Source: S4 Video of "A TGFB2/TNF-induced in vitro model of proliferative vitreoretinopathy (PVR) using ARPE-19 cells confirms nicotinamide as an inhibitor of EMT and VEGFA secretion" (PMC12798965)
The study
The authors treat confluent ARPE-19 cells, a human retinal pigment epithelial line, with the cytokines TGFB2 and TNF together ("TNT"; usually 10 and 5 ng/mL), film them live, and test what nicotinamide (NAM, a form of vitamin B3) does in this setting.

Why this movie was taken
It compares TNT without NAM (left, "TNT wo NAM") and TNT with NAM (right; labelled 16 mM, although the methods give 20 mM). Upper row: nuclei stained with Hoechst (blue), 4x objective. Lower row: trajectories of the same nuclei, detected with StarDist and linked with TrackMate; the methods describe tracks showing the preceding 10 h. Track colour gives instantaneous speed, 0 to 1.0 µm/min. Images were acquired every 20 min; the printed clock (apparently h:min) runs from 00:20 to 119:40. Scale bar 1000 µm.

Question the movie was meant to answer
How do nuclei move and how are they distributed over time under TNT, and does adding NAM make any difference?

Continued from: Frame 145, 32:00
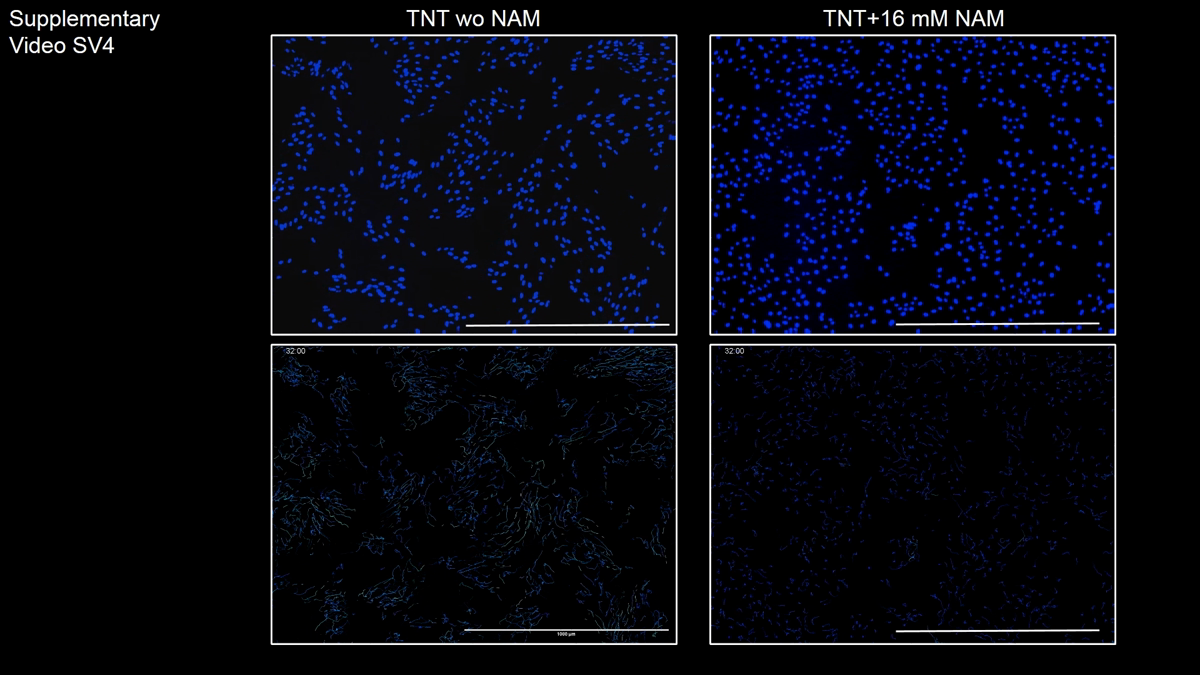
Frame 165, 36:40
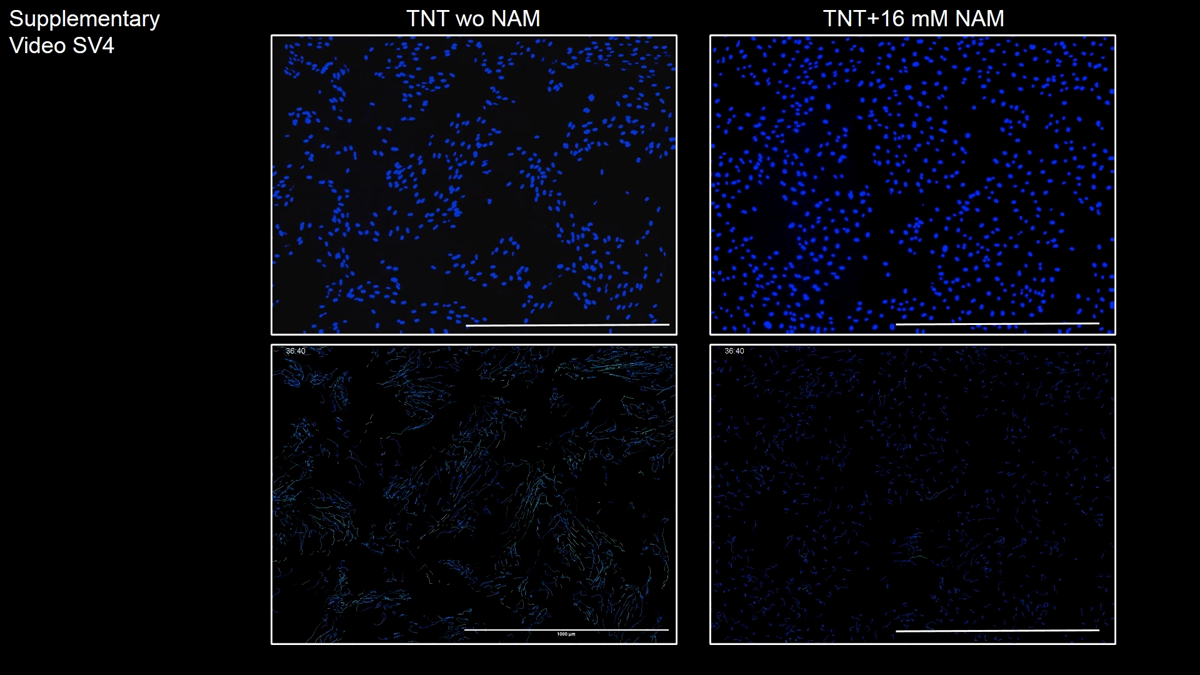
Without NAM, the cells are linking into a coarse network, with dense groups joined by strands of nuclei around widening nucleus-poor spaces. Cells right of centre, loosely scattered at 32:00, progressively draw into a compact cluster that stays connected by a diagonal chain to a crowded group at lower right. Long, nearly parallel tracks fan along this route, so cells are travelling together into and along the strand. On the left, others line up in a vertical file. The knot left of centre holds throughout, hinting that some groups are becoming more durable, although the dense lower row loosens. Such a pattern would suit cohesive cells pulling on neighbours and shared matrix, but contact-guided following could also produce it. Faster stretches now stand out in the upper-corner stream, a regional rather than general acceleration.

With NAM, the cells keep their broad arrangement and short tracks. The small group beside the central gap spreads again, so its tightening was temporary.

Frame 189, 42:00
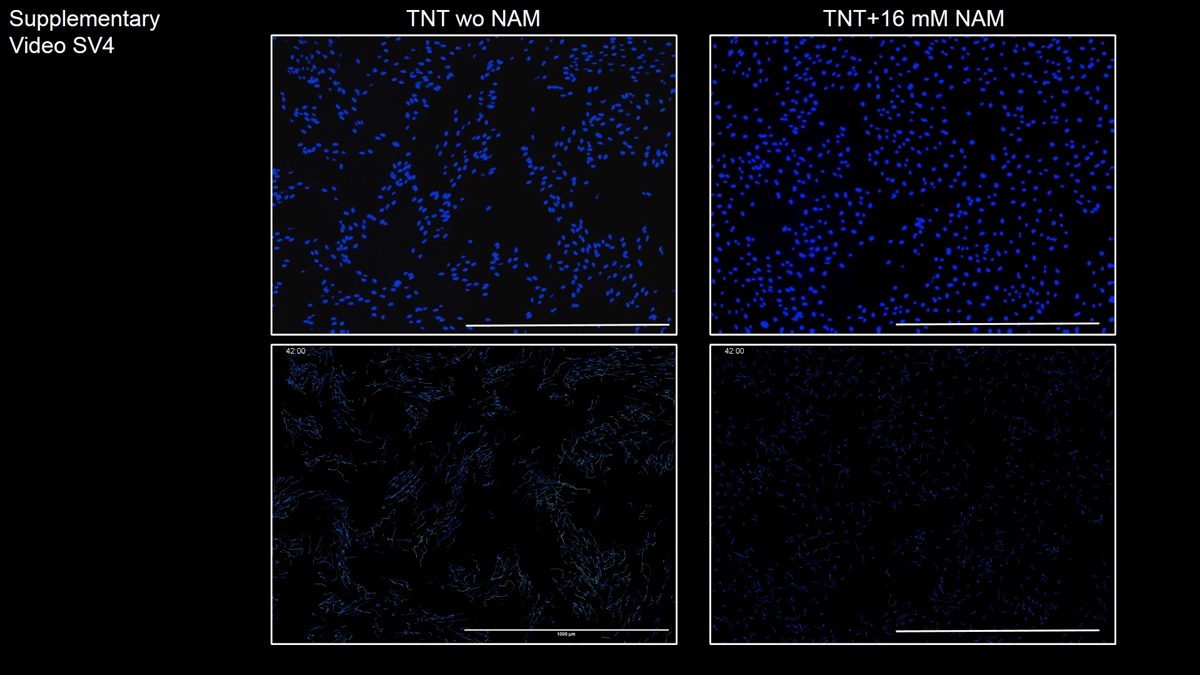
Without NAM, the cells keep their network but rebuild its strands as they move. The compact cluster right of centre, which had just formed at 36:40, steadily elongates into a narrow diagonal file that still leads into the lower-right crowd. Dense, roughly parallel tracks follow this route, so cells are redistributing along it. Other cells form a steep file in the upper middle, with a broad nucleus-poor space between the two strands. The knot left of centre persists as a smaller core, a second clump gathers beside it, and a chain of nuclei connects it to the left-hand cells. Connections therefore seem more durable than the shape of any one cluster. Tension between cohesive groups could draw out such strands, but so could cells following neighbours or aligned matrix. The upper-corner stream has lost most of its faster stretches, so that regional acceleration was temporary.

With NAM, the cells retain their broad arrangement and short tracks, showing that restraint continues into the second day without comparable strand formation.

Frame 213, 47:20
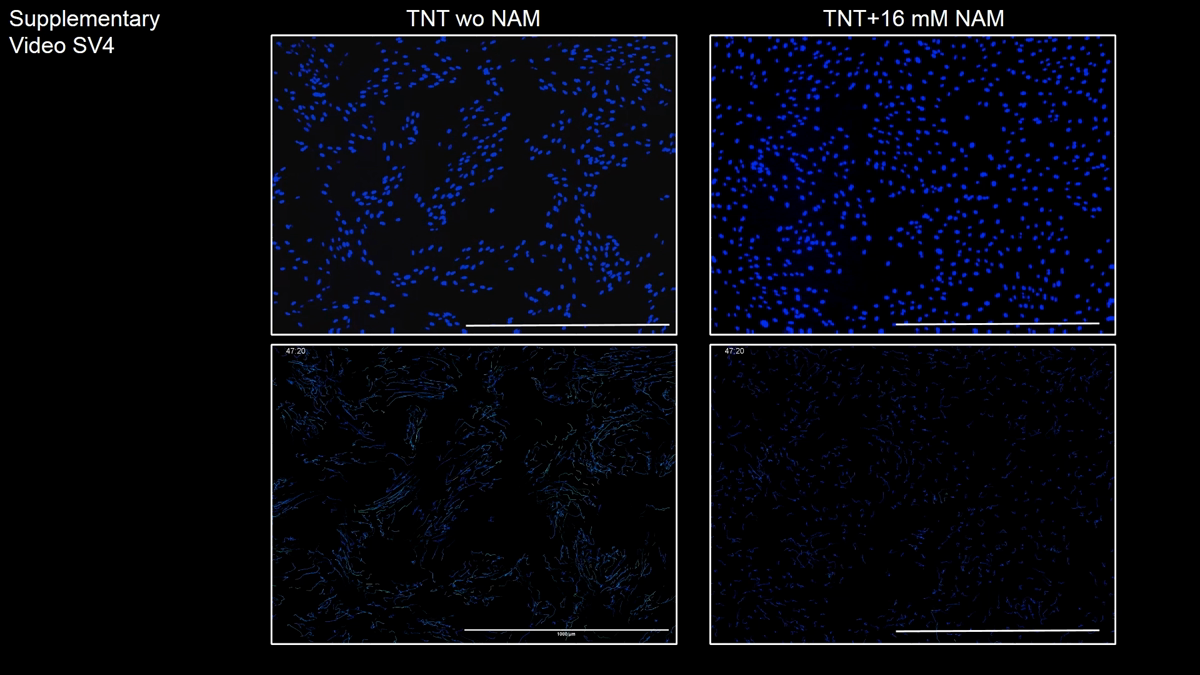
Without NAM, the cells keep the network connected while reshaping its clusters, which supports the idea that connections outlast individual aggregates. The knot left of centre, which had seemed durable at 36:40 and 42:00, steadily draws out into an oblique file toward the left-hand cells, with dense parallel tracks along the same axis. The clump beside it joins the upper-middle file in a longer diagonal band. Right of centre, the narrow strand widens and now reaches the upper-right cells, while its lower end condenses into a tighter cluster. Curved tracks near that upper junction suggest that cells are turning between routes rather than streaming straight. Traction between cohesive cells, with adhesions that slip and re-form, could explain this, but so could cells following one another or aligned matrix.

With NAM, one small group left of the central gap becomes more compact, but the surrounding arrangement and short tracks persist. Local gathering therefore remains possible without the long-range migration that rebuilds strands in the other culture.

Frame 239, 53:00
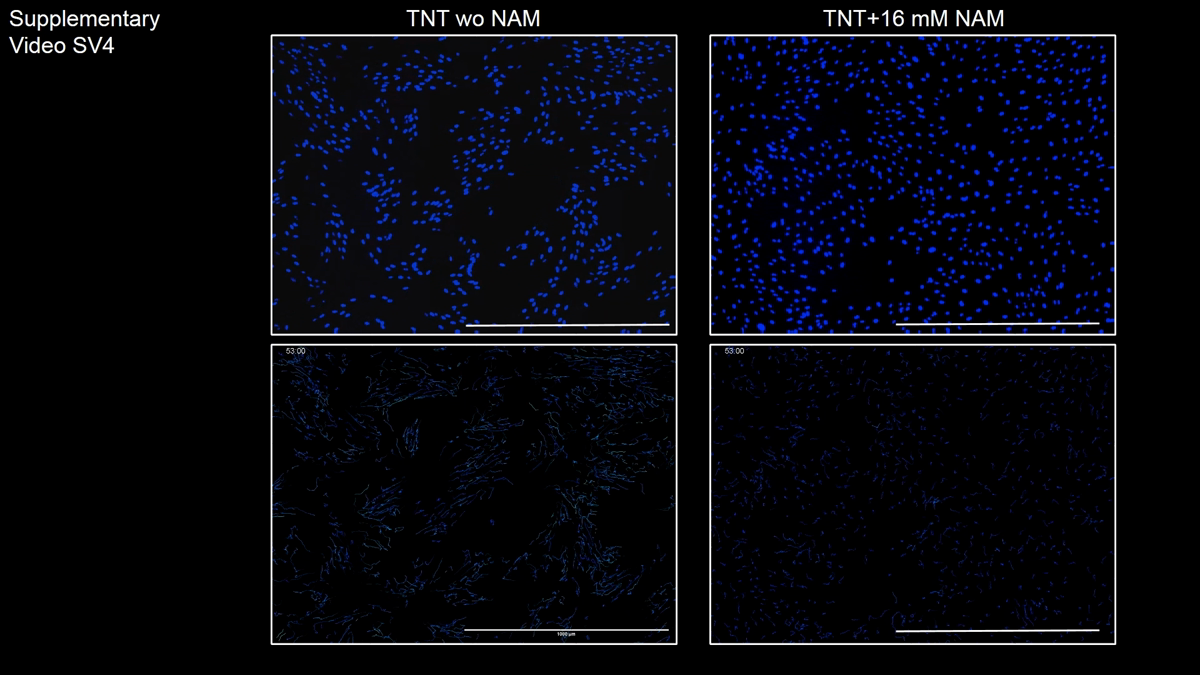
Without NAM, the cells are pulling back from several of their links and gathering into more separate islands, and they are also slowing. The oblique file left of centre shortens into a compact cluster as its connection to the left-hand cells thins. The diagonal band beside it splits, leaving a clump below and a broader group above, and the lower row also breaks up. Right of centre, the lower cluster loosens while a tighter one forms higher on the strand. Tracks fan into this new cluster, so its cells arrive from more than one direction. My reading that connections outlast individual aggregates was therefore too strong. Cohesive cells may be retracting into clusters when tension overcomes thin bridges, but cells simply leaving the bridges would look similar. The typical speed, averaged over 2 h, has slipped from about 0.21 µm/min around 40 h to 0.18, and the 10 h gain from about 80 to 70 µm, so the phase of fastest migration has ended.

With NAM, the small compact group left of the central gap loosens again, while the gap, broad arrangement and short tracks persist: local crowding still does not grow into regional clustering.

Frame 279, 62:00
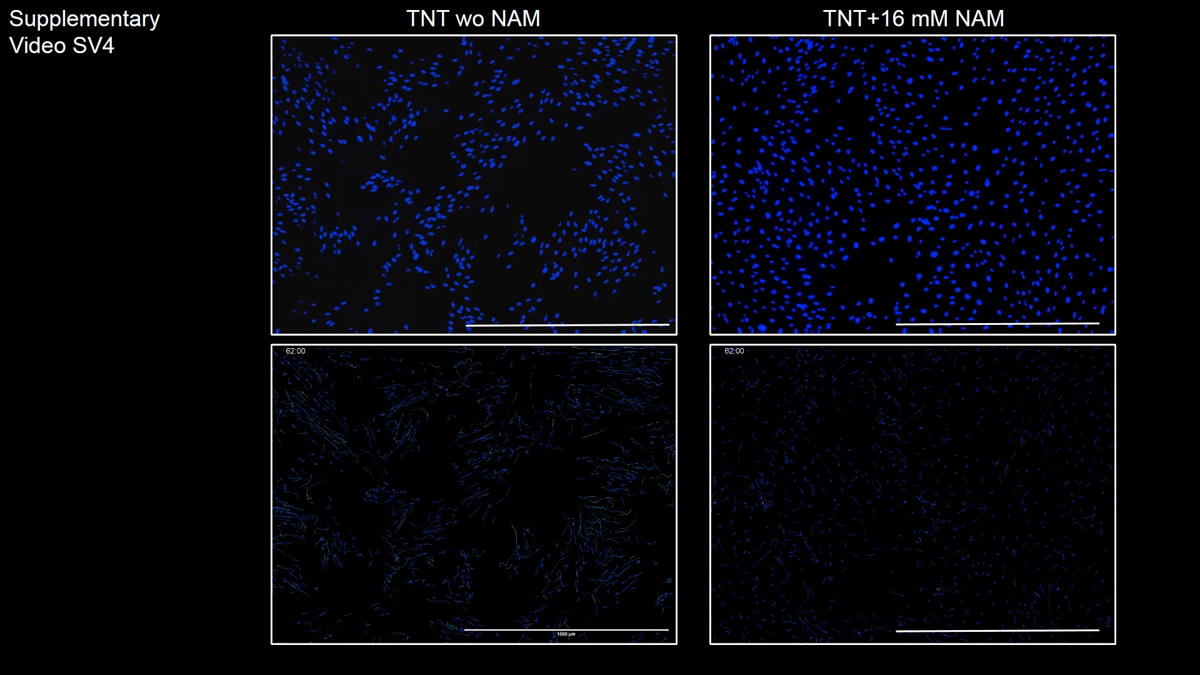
Without NAM, the cells are reconnecting, so the retreat into islands at 53:00 was another temporary phase rather than a lasting break-up. The compact cluster left of centre thins to a short row, while the clump beside it steadily draws out into a diagonal band that rejoins the central group above. Right of centre, the tight cluster loosens and the central nucleus-poor space becomes wider and rounder, growing from about 160 to 190 µm in radius. Cells on its right border travel a median of about 67 µm but gain only about 14 µm away from the opening, so the space widens mainly as cells shuffle along and between its edges, with a slight outward bias. Tension toward neighbours or preference for contact over open substrate could give that bias. Long parallel tracks show a coordinated stream at upper left. The cells have slowed further, to about 0.14 µm/min, the speed of their first hours, so reorganisation this extensive does not require fast migration.

With NAM, the cells keep short tracks and the central gap persists, but the smaller early gaps have largely filled and nuclei are spaced more evenly than at the start. Restraint therefore continues well into the third day without freezing local spacing.

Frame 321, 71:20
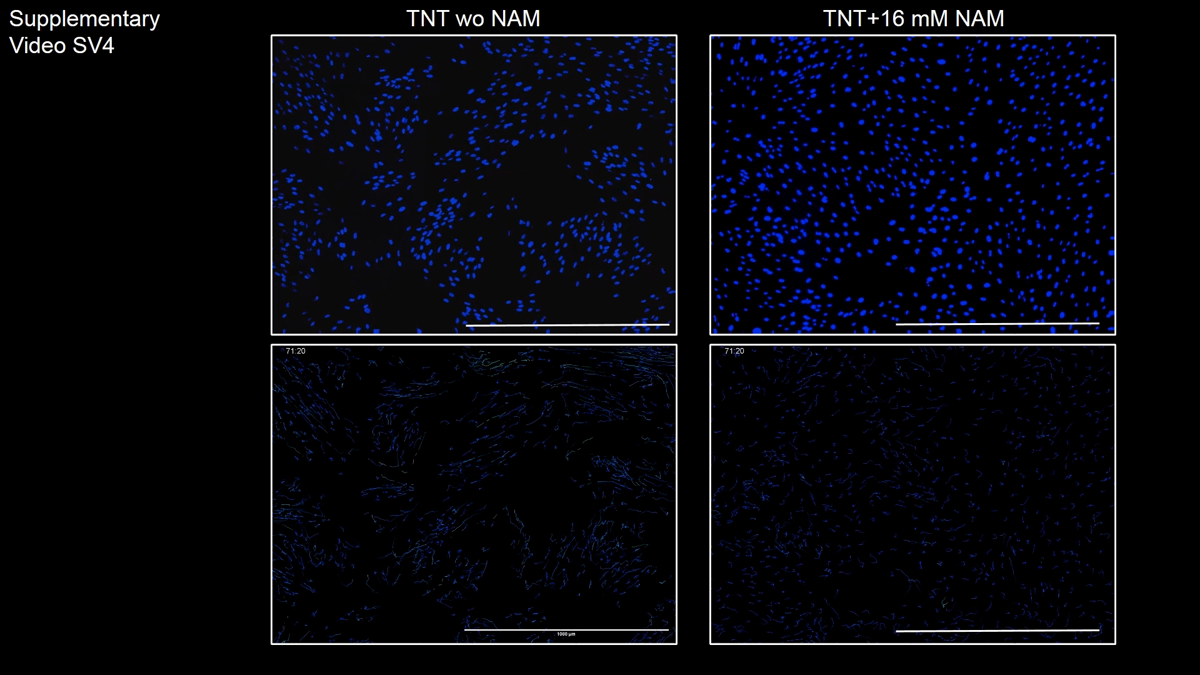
Without NAM, the cells stay mobile, but the large central nucleus-poor space now outlasts the groups around it. Over nine hours its border remains largely clear while that border is rebuilt. To its left, the diagonal band of 62:00 condenses into a tight lower cluster and its link to the upper group thins. On the right, a nearly continuous band separates as its upper cells draw into a compact island, where dense tracks mark active gathering, leaving a gap above the lower-right crowd. Reconnection is thus giving way to local retraction again. Cohesive cells under actomyosin tension could shorten bridges and keep the opening from filling; cells preferring contact with neighbours over open substrate would look similar. Long parallel tracks persist above the opening, with only sparse fast stretches.

With NAM, the cells retain their broad arrangement and main gap, and their spacing keeps evening out. Slightly longer tracks do not mean that the cells have become more mobile: the whole field has slipped sideways by about 17 µm since 62:00, and without that shift the cells still gain only about 26 µm in 10 h, as before.

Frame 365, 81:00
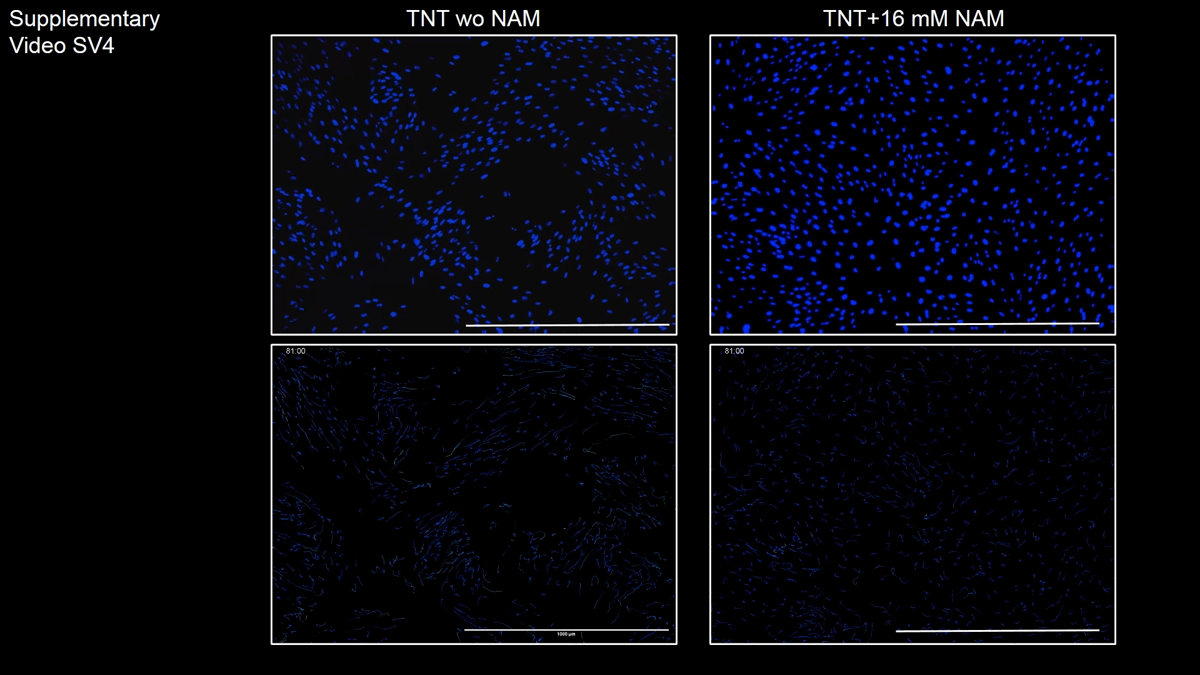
Without NAM, the cells reconnect while the central nucleus-poor space persists, so its border again behaves as a cohesive but replaceable ring. To its left, cells progressively line up in a diagonal chain that joins the left-hand population to the lower cluster. Above it, scattered cells condense into a slanting band, and the upper-middle group rounds into a compact clump. On the right, the island that formed at 71:20 loosens while a thin chain rebuilds toward the lower-right crowd, whose inner cells draw into a small cluster. Tension along these links could hold the opening clear, although neighbour-following would also keep cells at its edge. Fast stretches near the top have largely faded, and the slow decline in speed continues even as remodelling goes on.

With NAM, the cells at lower left gather into a denser patch, so restraint is incomplete locally. Elsewhere the spacing is the most even so far: the main gap has largely filled, and the widest nucleus-free area shrinks from about 120 to 85 µm in radius. Because the cells still gain little ground individually, small shifts into free space, perhaps helped by cell spreading, seem enough to close it. No wider clearing or strands form.

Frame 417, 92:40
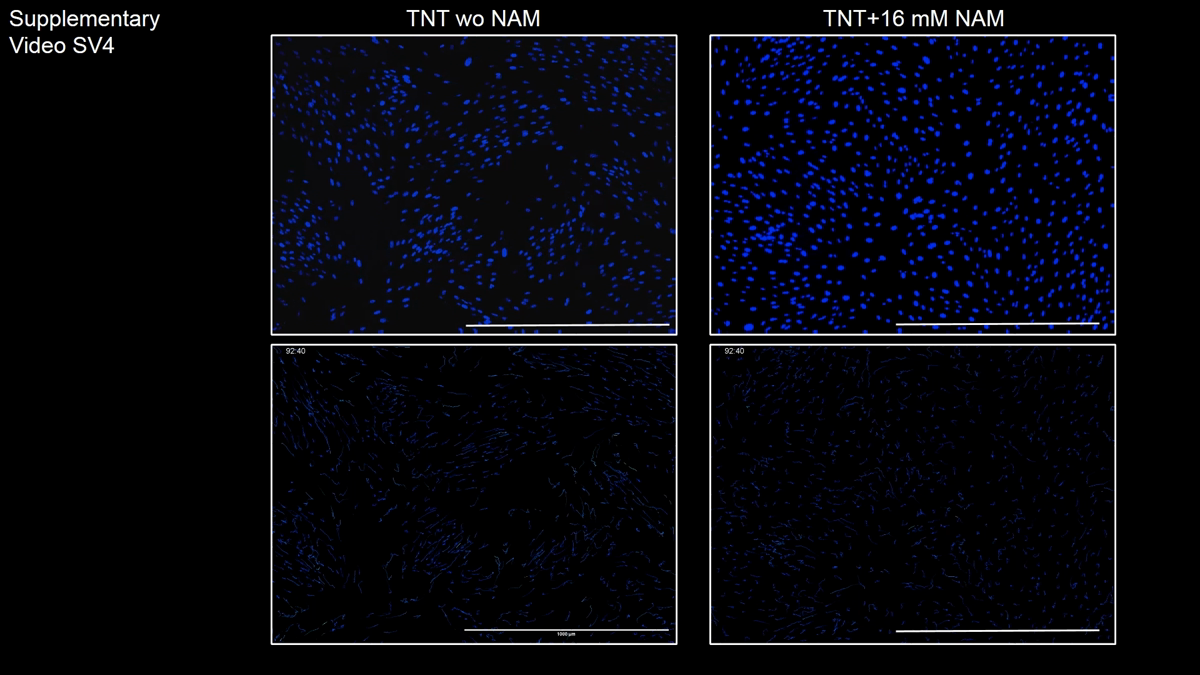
Without NAM, the cells are still regrouping but more slowly, and their clusters are spreading rather than tightening. Tracks are generally shorter and dimmer than at 81:00, with almost no fast stretches, and typical speed is down to about 0.10 µm/min, half of what it was around 40 h. The diagonal chain to the left-hand population thins, the lower cluster loosens, and the band above the opening broadens into a looser group. On the right, other cells draw into a short slanting file. The central nucleus-poor space is now shrinking, from about 170 to 135 µm in radius, as these groups spread into it. Falling traction or protrusion, perhaps as cytokine signalling wanes or contacts and matrix mature, could slow the remodelling; rising cell number adds crowding, and fading stain or growing light damage cannot be excluded.

With NAM, the cells keep short tracks, but the lower-left patch condenses around its upper part while the group below it spreads. A second small cluster gradually forms nearer the centre. These cells can hold local groups for hours, yet no strands or broad clearing follow. The contrast in motility is narrowing, mainly because the cells without NAM are slowing.

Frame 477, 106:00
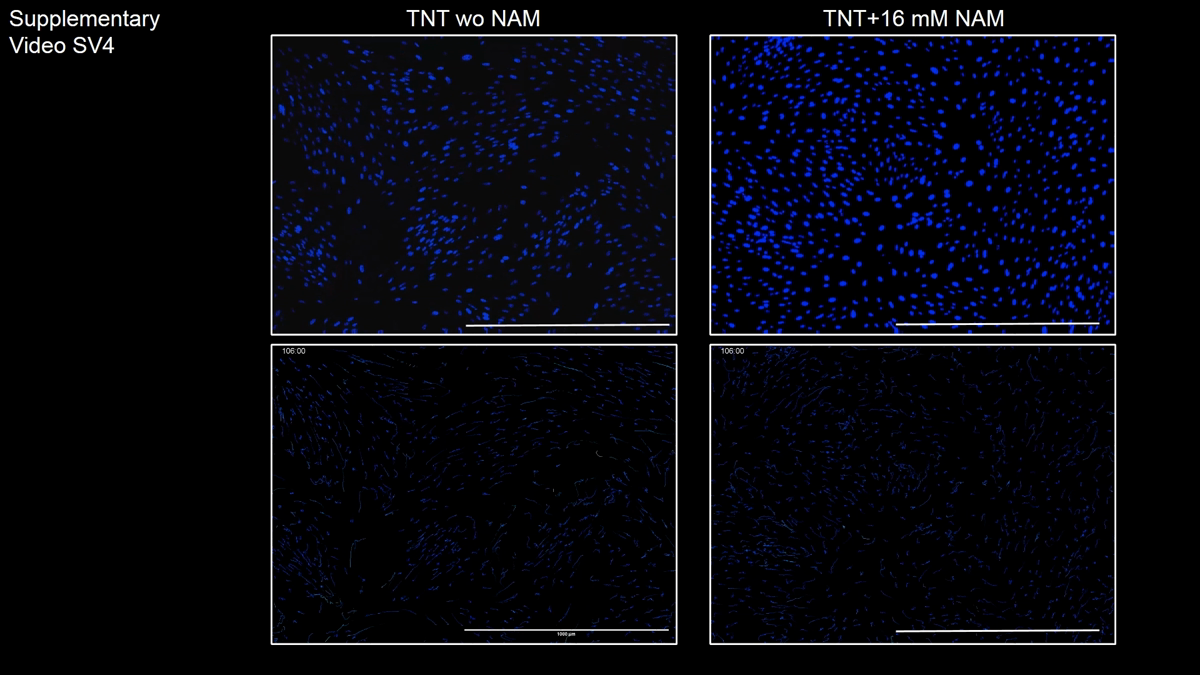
Without NAM, the cells keep slowing and their groups now mostly persist or disperse instead of rebuilding. The lower cluster holds its place throughout and becomes rounder, with a clear nucleus-poor space between it and the left-hand group. The band above the central opening spreads and the small right-hand group scatters, and the opening itself has closed down to about the size of the chance gaps seen at the start. Tracks stay short and dim apart from a few isolated stretches. Weaker traction or more stable adhesions could leave established clusters in place while looser ones relax.

With NAM, the cells are multiplying again: nuclei increase by more than a tenth, from about 730 to 820, and some visibly split in two. The small central cluster tightens early, then loosens, and the lower-left patch spreads, but other cells gather at the upper-left edge and in a patch of closely packed nuclei left of centre. Longer, parallel tracks toward the upper left come largely from a sideways shift of the whole field; without it, the cells gain about 31 µm in 10 h, almost as at 92:40. Local crowding is therefore growing, probably in part through division, without clear evidence that NAM's restraint is weakening.

